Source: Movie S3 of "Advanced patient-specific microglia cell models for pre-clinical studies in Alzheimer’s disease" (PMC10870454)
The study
The authors turn human blood monocytes into microglia-like cells (MDMi) and culture them in 2D, in 3D Matrigel, or in 3D Matrigel together with ReNcell VM, a human neural progenitor line that differentiates into neurons and glia. They compare cells from Alzheimer's disease patients and healthy controls.

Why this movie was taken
It is an example of live imaging of a 3D co-culture (MDMi plus ReNcell VM) given amyloid-β. FITC-labelled Aβ1-42 peptide (green) was added at 5 µM at day 35, and imaging began about 24 h later, to let aggregates form. Cells carry no fluorescent label and are seen in grey transmitted light. Single panel, 10X objective; the donor group is not stated. The printed clock runs from 0 to 100 h over 26 frames, so about 4 h apart (the methods state every 12 h for 7 days). A scale bar is at bottom left; its label is small, probably 50 µm.

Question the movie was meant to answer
How do the microglia-like cells behave over days in the presence of amyloid-β aggregates, in position and in shape?

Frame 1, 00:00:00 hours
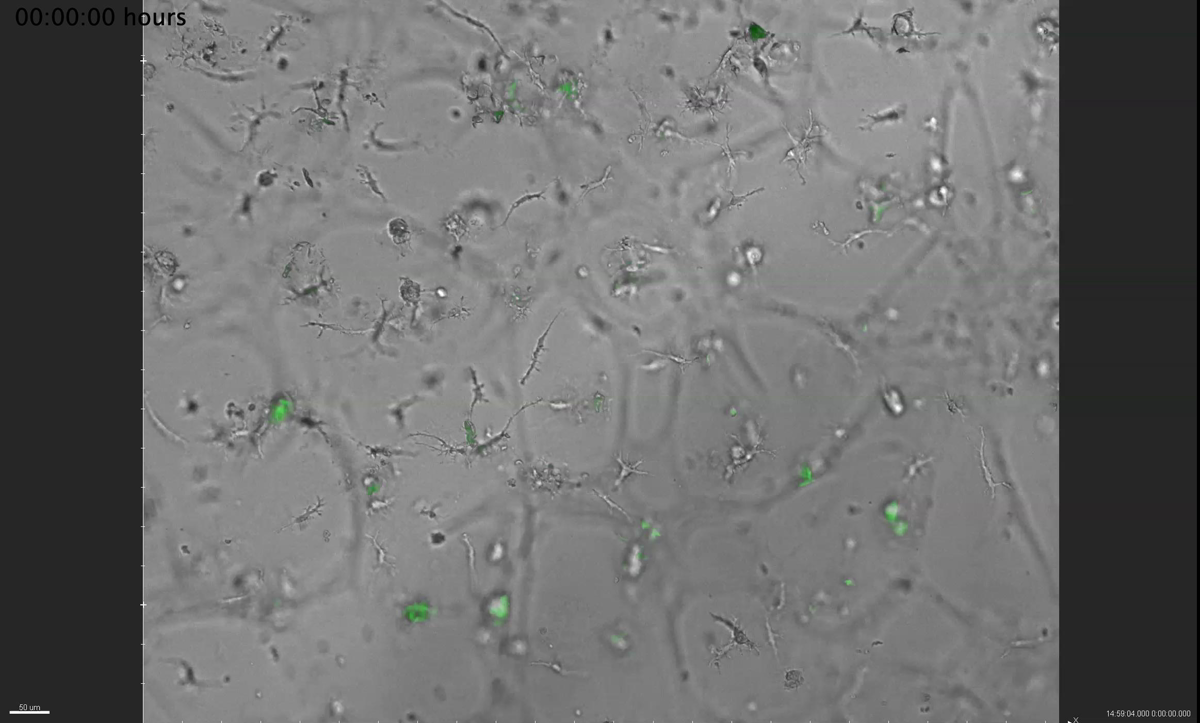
This culture puts human microglia-like cells, made from blood monocytes, into a Matrigel scaffold with neurons and glia differentiated from ReNcell VM progenitors. Microglia normally probe their surroundings by extending and retracting actin-rich processes, and they bind aggregated amyloid through surface receptors such as TREM2 and scavenger receptors, then engulf it or gather around it. The experiment asks whether these cells move toward FITC-Aβ1-42 aggregates over four days, and whether they change shape as they do.

About a day after the peptide was added, the Aβ has already condensed into scattered, discrete clumps. No diffuse Aβ shows between them, but weak FITC would be hidden under the brighter transmitted image, so unaggregated peptide cannot be ruled out. Many small cells are spread singly through the gel, some slender with spiny side branches, others stellate, and a few round and granular; these are probably the MDMi, although without a cell label their identity rests on shape. The broad, blurred cables linking into a mesh out of focus are probably bundles of ReNcell processes and cells. Several Aβ deposits already overlap cell bodies or small cell clusters, while others lie apart from any sharply focused cell. Contact may therefore have begun before filming, but a single projected view cannot separate engulfed peptide from peptide stuck to the surface or lying above or below a cell.

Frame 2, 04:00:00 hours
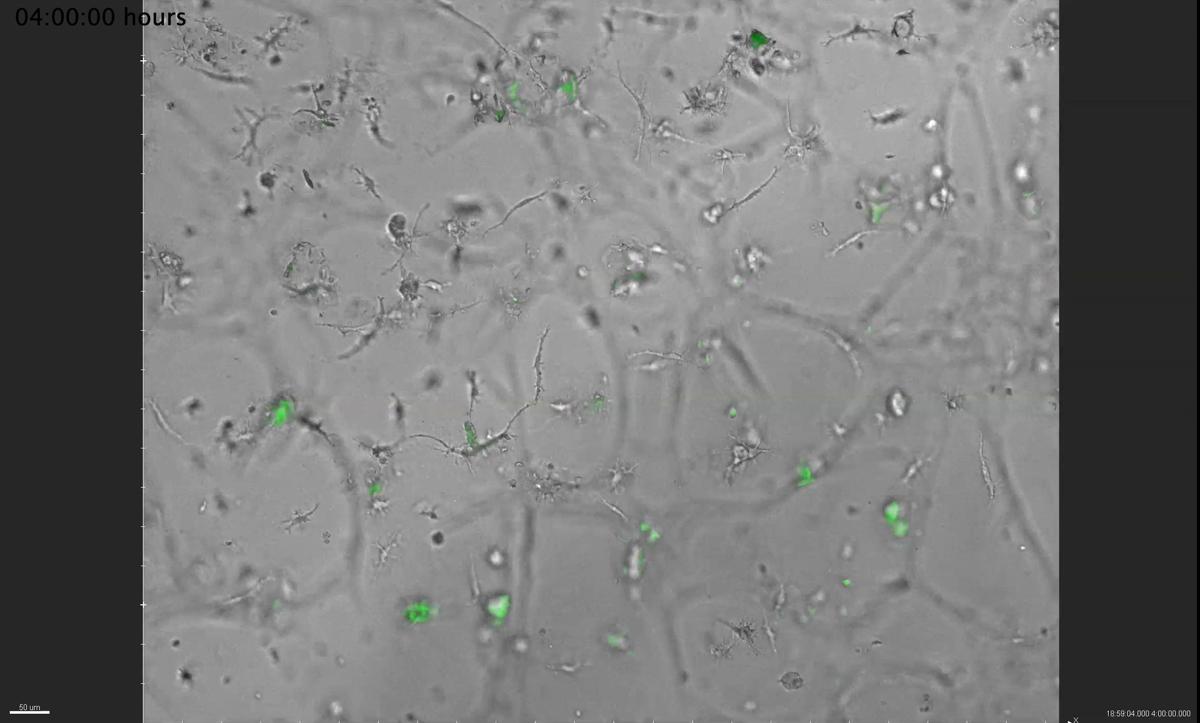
The presumed MDMi are remodelling their processes and shifting locally, while most Aβ deposits stay within a few micrometres of where they began. Over four hours the slender cell beneath the deposit near the clear, rounded cells loses much of its long, curved extension and becomes shorter and straighter. A small spiny cell farther down becomes more evenly radial. Near the centre, a slender cell shifts a short distance lengthwise, so that its end now meets, at least in projection, the long process of a cell overlapping Aβ.

These changes probably reflect actin-driven extension at some tips and retraction at others, as cells grip and release the matrix, although movement out of focus could shorten a process too. The blurred cable mesh holds its layout, so the remodelling is not simply the gel deforming. One large deposit does move, creeping about 8 µm toward the dark cell beside it, so local pulling may have begun there. Aβ signal brightens at widely separated deposits together; continued aggregation is possible, but such synchrony may come from imaging. With no deposit clearly shrinking and cells shifting without a shared direction, the behaviour fits local exploration better than recruitment to amyloid so far.

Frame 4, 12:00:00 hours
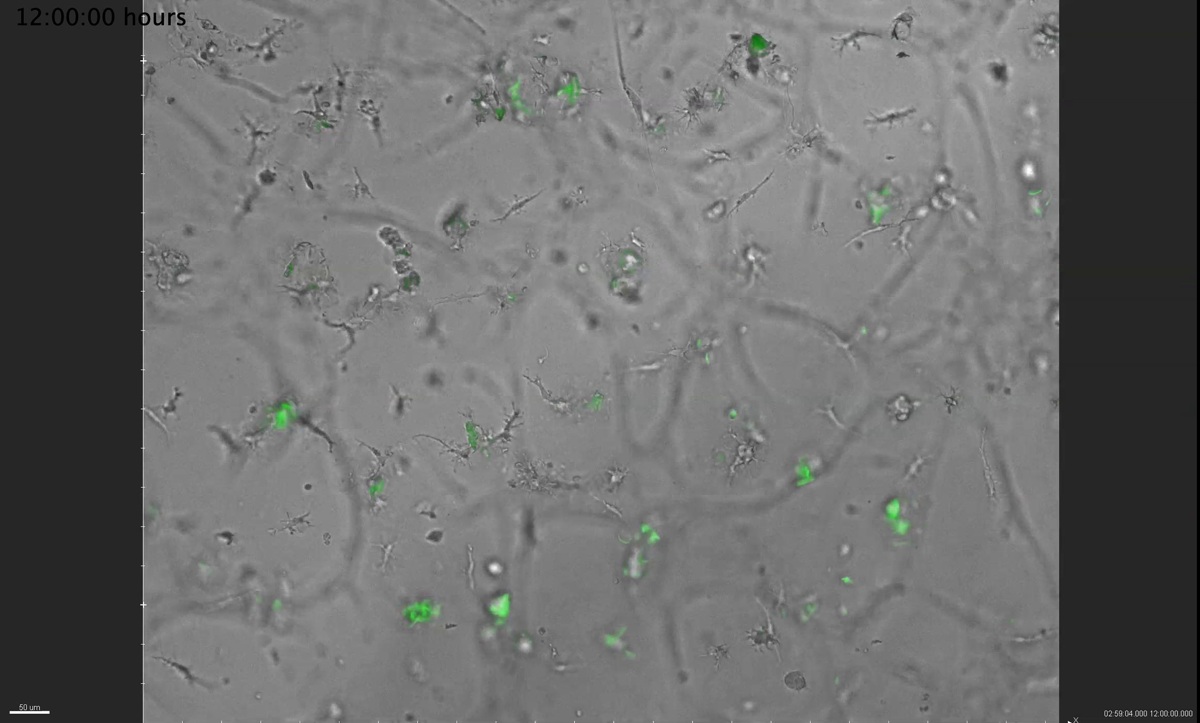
The presumed MDMi keep rebuilding their arms, and the changes are reversible. The slender cell beside the deposit near the clear, rounded cells, which had shortened by 4 h, now reaches toward those cells with a longer, branched process. Near the centre, the cell overlapping Aβ loses its long arm and forms a shorter, more branched one, while its deposit stays put. The slender cell it had met is no longer in its old place; a branched cell now lies closer to the neighbouring deposit, possibly the same one relocated, but 4 h sampling leaves its identity uncertain.

Weak Aβ signal now overlaps a compact cell above the rounded, granular group and parts of that group too, suggesting binding or uptake, though a focal change could also reveal it. Deposits across the field brighten together, most strongly by 8 h, so rising signal at one cell is weak evidence of uptake there. The large deposit that had begun to move is now about 14 µm from its start, close against the dark cell, which itself shifts less; cell traction is plausible. Other large aggregates hold their places. Several additional blurred cables appear while the main mesh remains, consistent with ReNcell remodelling or focal drift. Local probing near amyloid therefore still fits better than general recruitment.

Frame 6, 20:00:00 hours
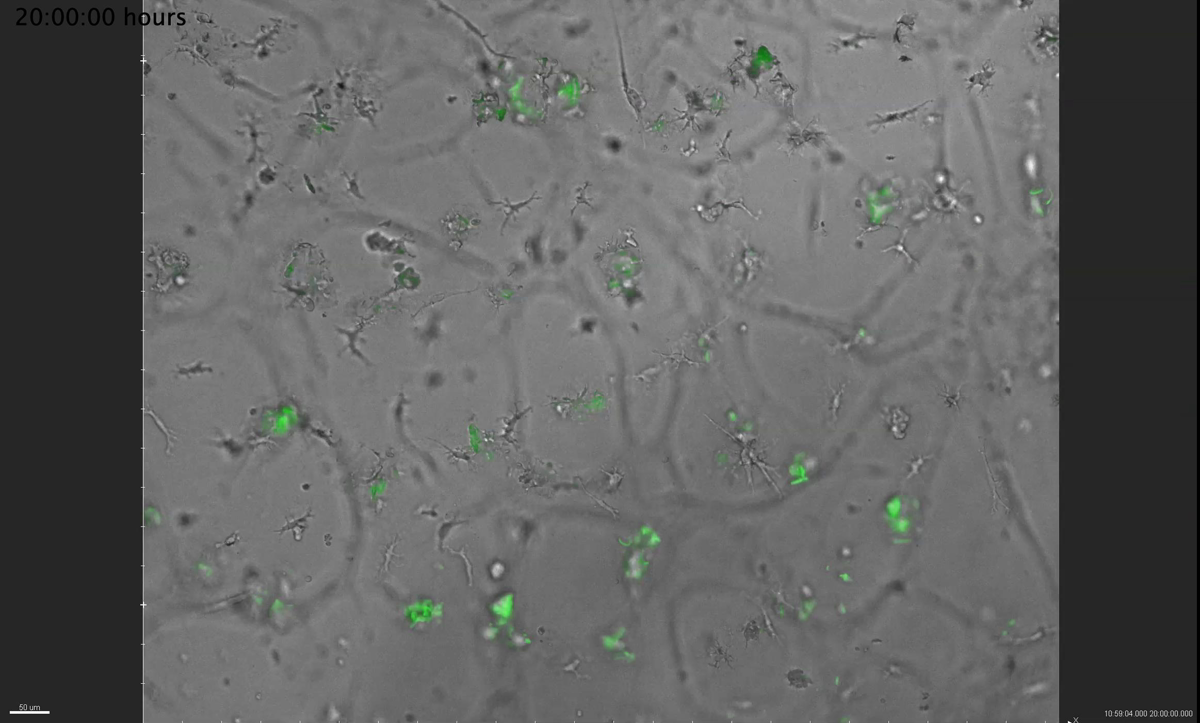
The presumed MDMi are now engaging nearby amyloid more closely, while still rebuilding their arms within hours. Near the centre, the elongated cell that pointed toward a deposit shortens by 16 h, and by 20 h its spiny body abuts or overlaps that deposit. This fits short-range approach and binding. The Aβ there looks broader and more broken up, but deposits far apart all brighten and broaden together between 16 and 20 h, so the change does not show that this cell is eating it. The compact cell with weak Aβ now appears granular with several Aβ puncta, which fits binding or uptake, though its depth remains unresolved.

To its right, a stubby cell among small deposits opens into a large radial form, with long arms pointing toward the bright deposit beside it. Elsewhere, a cell sends a long process toward an Aβ-associated cell by 16 h, then shortens it by 20 h, which again suggests probing.

The bright deposit beside the dark cell moves about 15-20 µm in these 8 h, roughly 30 µm in all, and now overlaps that cell. Cell traction is plausible, because most other aggregates move only a few micrometres. General recruitment is still not evident.

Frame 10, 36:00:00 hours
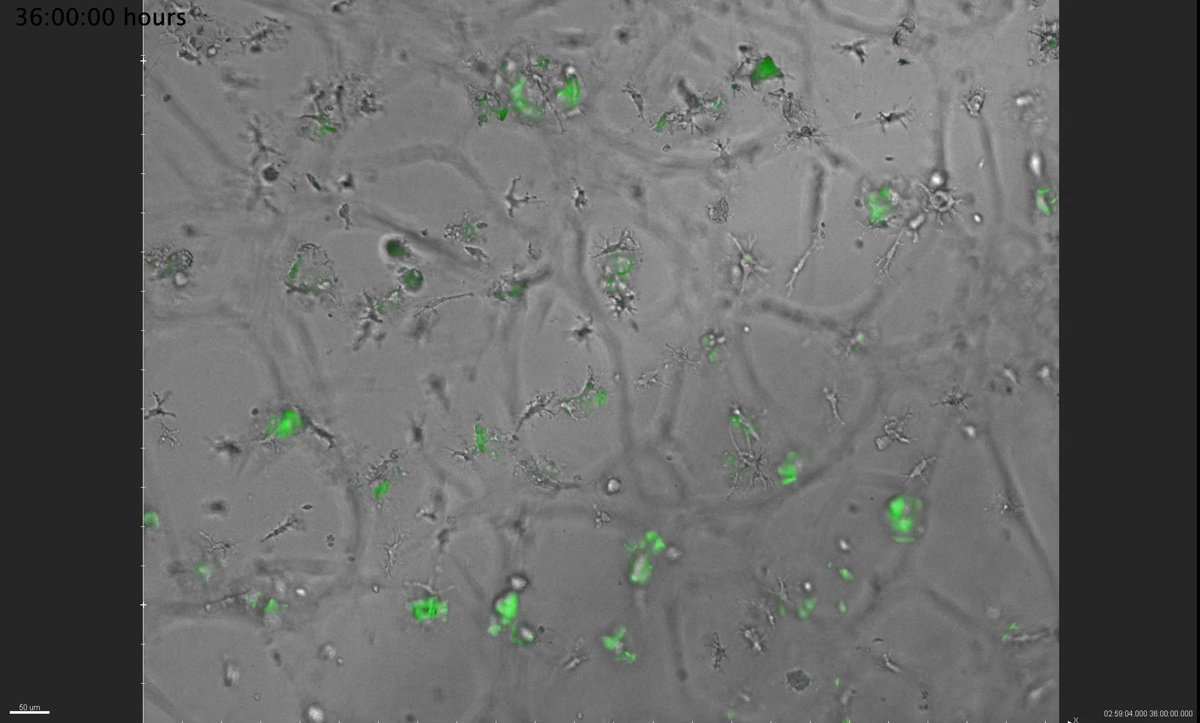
Some presumed MDMi now travel to amyloid instead of only probing it, although this is not field-wide recruitment. The branched cell below the rounded, granular group elongates toward faint Aβ puncta by 24 h, then carries its body up beside them by 32 h and spreads arms there: extend, attach, pull forward. Farther toward the centre, a dark, out-of-focus body drifts to another weak deposit and abuts it by 32 h, where the Aβ signal then looks stronger, through gathering, a change of depth or the brightening seen at most deposits.

The large radial cell gives the clearest sign of pulling. By 24-28 h its long arms reach the edge of the bright deposit beside it, and between 20 and 36 h that deposit moves about 15 µm toward the cell while nearby debris stays put. Actomyosin traction through Aβ-bound arms would do this, though strain in the local gel could too. The deposit beside the dark cell also moves about 15 µm more.

One rounded cell gains Aβ signal after 28 h, consistent with uptake, but its rounding and halo could also mean a dying cell or altered focus, and weak FITC shows more readily over so dark a body.

Another cell migrates tens of micrometres without reaching visible Aβ. Large deposits persist, so any clearance is slow.

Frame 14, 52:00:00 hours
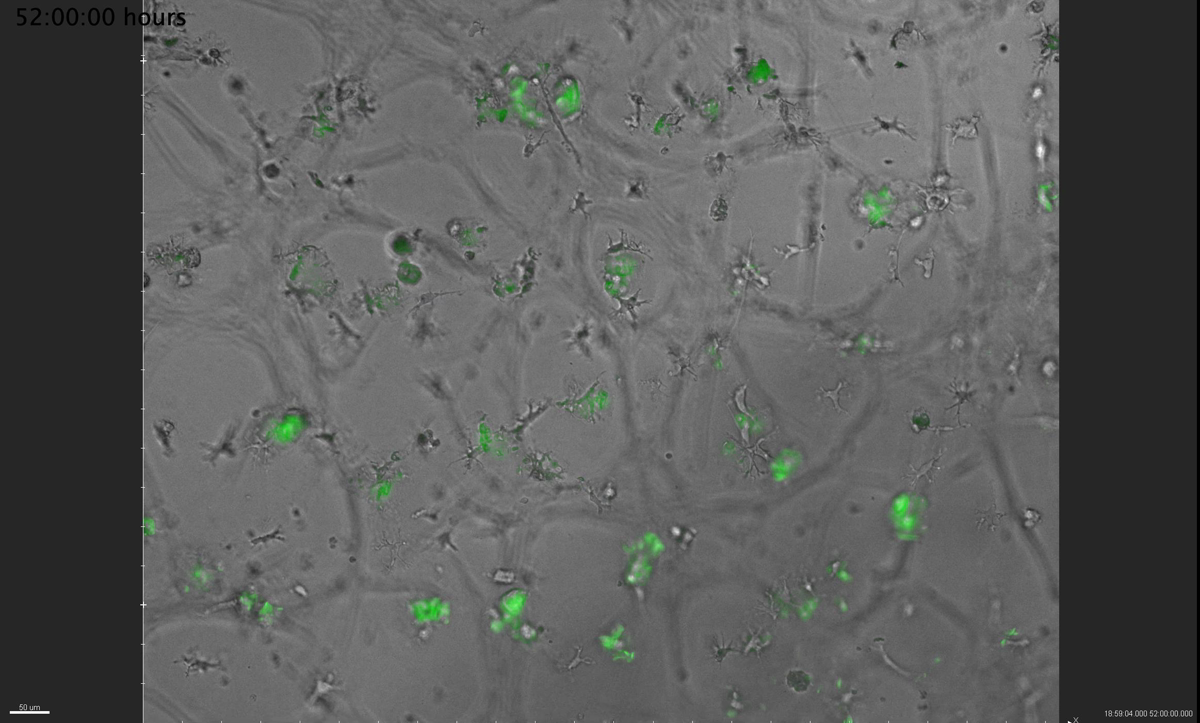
The presumed MDMi stay highly motile, and one turns into a compact, FITC-positive body whose state is unclear. Right of centre and away from any large deposit, a branched cell sends out an arm by 40 h, turns granular by 44 h, and by 48–52 h has a dark, smooth, round part with dim FITC signal. The body still carries an arm at 48 h, and at 52 h a process links it to a neighbouring stellate cell. Peptide held in a large vacuole, or a leaky, dying cell that binds peptide, would both look like this. Corpse-sensing by the neighbour is possible, but the arm's owner is unclear. The rounded cell that gained signal after 28 h is just as ambiguous.

The bright deposit beside the large radial cell creeps about another 10 µm toward it, and the puncta above it move toward that deposit. Aβ that began about 120 µm apart now lies about 75 µm apart around this arm-bearing cell, which fits slow gathering by traction.

In the dense cell cluster ringed by Aβ, a slender cell lies between the two bright deposits by 48 h and still spans them at 52 h. Another cell travels down and partly back without settling on Aβ, like a search. Large deposits persist, so engagement is not yet clearance.

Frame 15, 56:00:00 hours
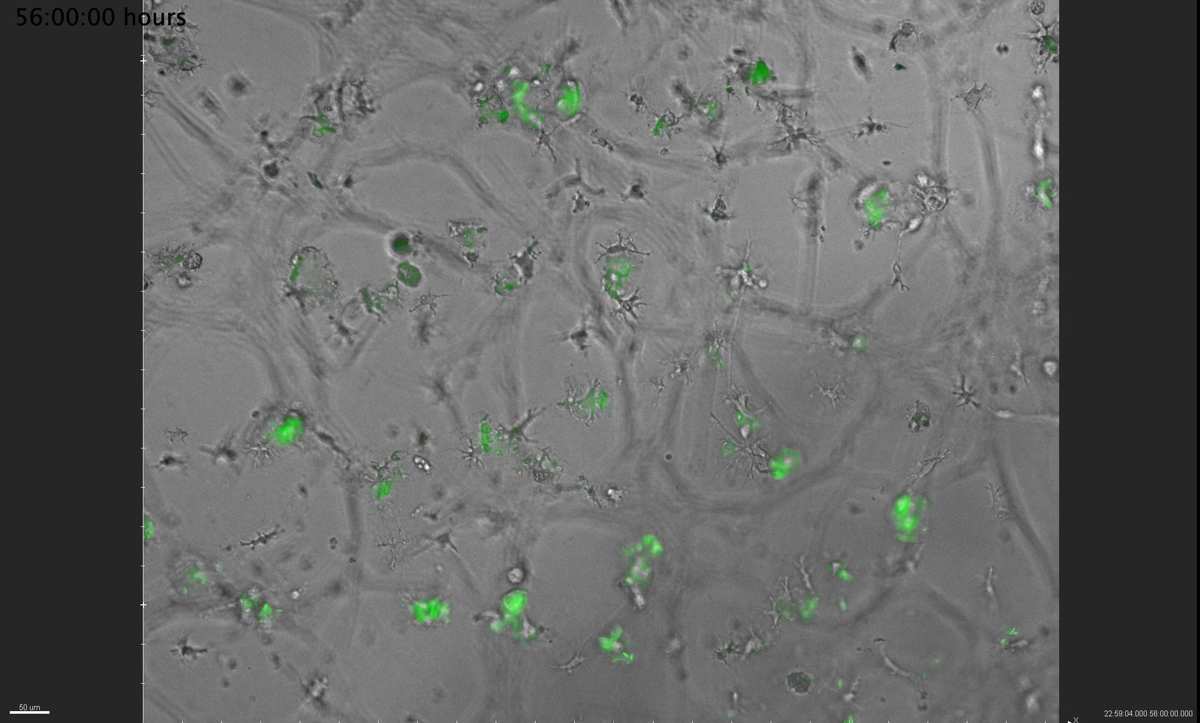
The presumed MDMi keep alternating between extended and compact forms beside amyloid, and contact can be brief. At the large deposit beside the clear, rounded cells, the big stellate cell pulls in its radial arms and becomes a compact, ruffled, vesicle-filled body. The Aβ beside it looks narrower, but focus may also have changed, so active compaction or digestion is only a guess. In the dense cluster ringed by Aβ, the slender cell that spanned two bright deposits no longer lies between them, and both deposits remain. Near the centre, the bridge between two Aβ-associated cells opens, leaving a spiny cell spread against one deposit.

The compact, FITC-positive body right of centre turns lumpy and vesicular, with its dim FITC signal now uneven. A living cell full of vacuoles, a cell breaking up, or a phagocyte closing over it would all look similar. The process linking it to the stellate neighbour is gone, and that neighbour keeps its distance, so any corpse-sensing by this cell has not led to visible engulfment.

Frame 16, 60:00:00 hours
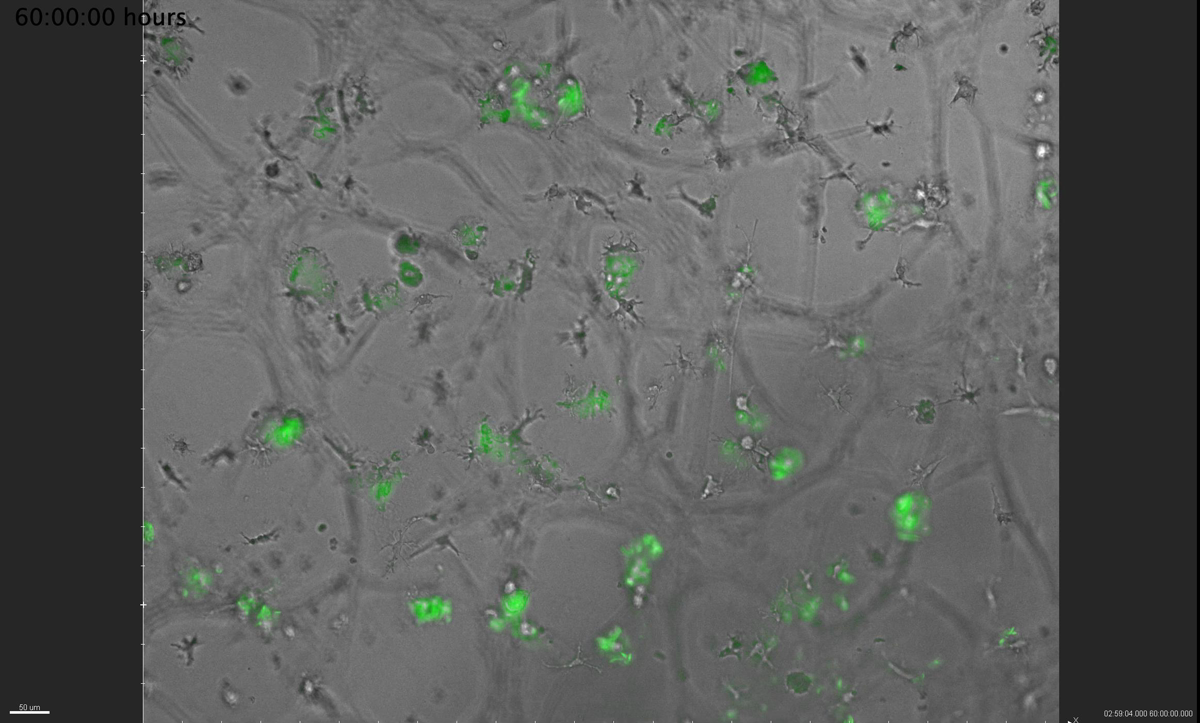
The presumed MDMi around amyloid are mostly drawing in or reshaping their arms, while the deposits hold their positions. The clearest case lies right of centre: the long-armed stellate cell between two deposits gives way to compact, bright, round bodies beside the same Aβ. Arm retraction during engagement could produce this, but so could early death or cells arriving from another depth. At the large deposit beside the clear, rounded cells, the compact vesicle-filled cell stays compact with a ruffled surface, while a separate cell beneath it stretches along the Aβ.

On the left, a large spiny-rimmed body now shows hazy Aβ signal across its interior instead of mainly along one edge. This cannot be read as uptake, because FITC jumps at deposits across the whole field in this one step and the transmitted image darkens at the same time, which also lets weaker signal show.

The FITC-positive body right of centre is lumpy and now has thin arms. One meets its stellate neighbour, and another branches on the far side. These arms favour a living cell over a corpse, if they belong to the body. The neighbour has not engulfed it. Large deposits persist.

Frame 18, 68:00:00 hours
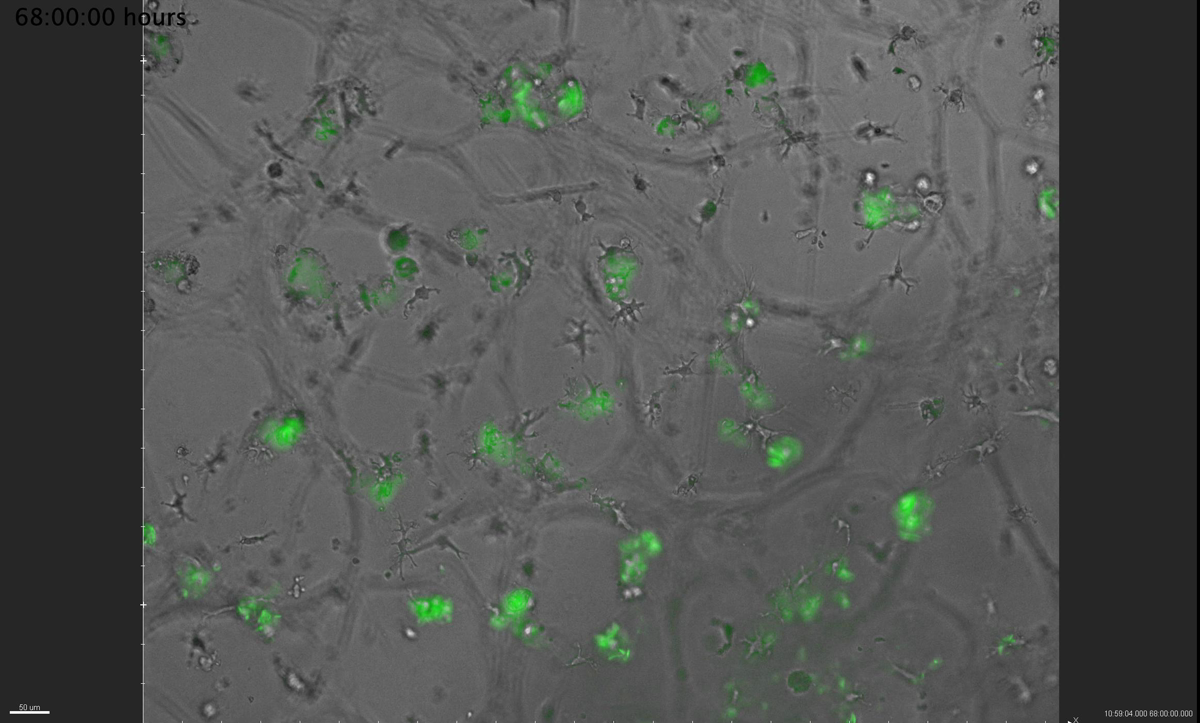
The presumed MDMi sit among a group of Aβ deposits right of centre that now move as one. Three deposits there shift the same way, up by roughly 10-25 µm, mostly after 64 h, while large deposits elsewhere hold still. The bright round bodies beside them disappear and a cell spreads branched arms among the three. The deposits do not close on each other in this step, so the cell is not simply reeling them in. Traction by this or an unseen cell could move the group, but a local contraction of the gel or ReNcell cables fits a shared shift at least as well. Renewed arms here make early death less likely, unless this is a different cell.

At the large deposit beside the clear, rounded cells, the compact vesicle-filled cell persists with few arms. A refractile, round cell above it becomes smoother and more isolated, and another round one appears beside the Aβ by 68 h, consistent with detachment, death or arrival. The Aβ remains.

The FITC-positive body changes outline and keeps thin arm-like extensions, so a living, vacuolated cell is plausible. Its stellate neighbour touches or nearly touches it until 64 h, then draws back into a short-armed form, again without visible engulfment.

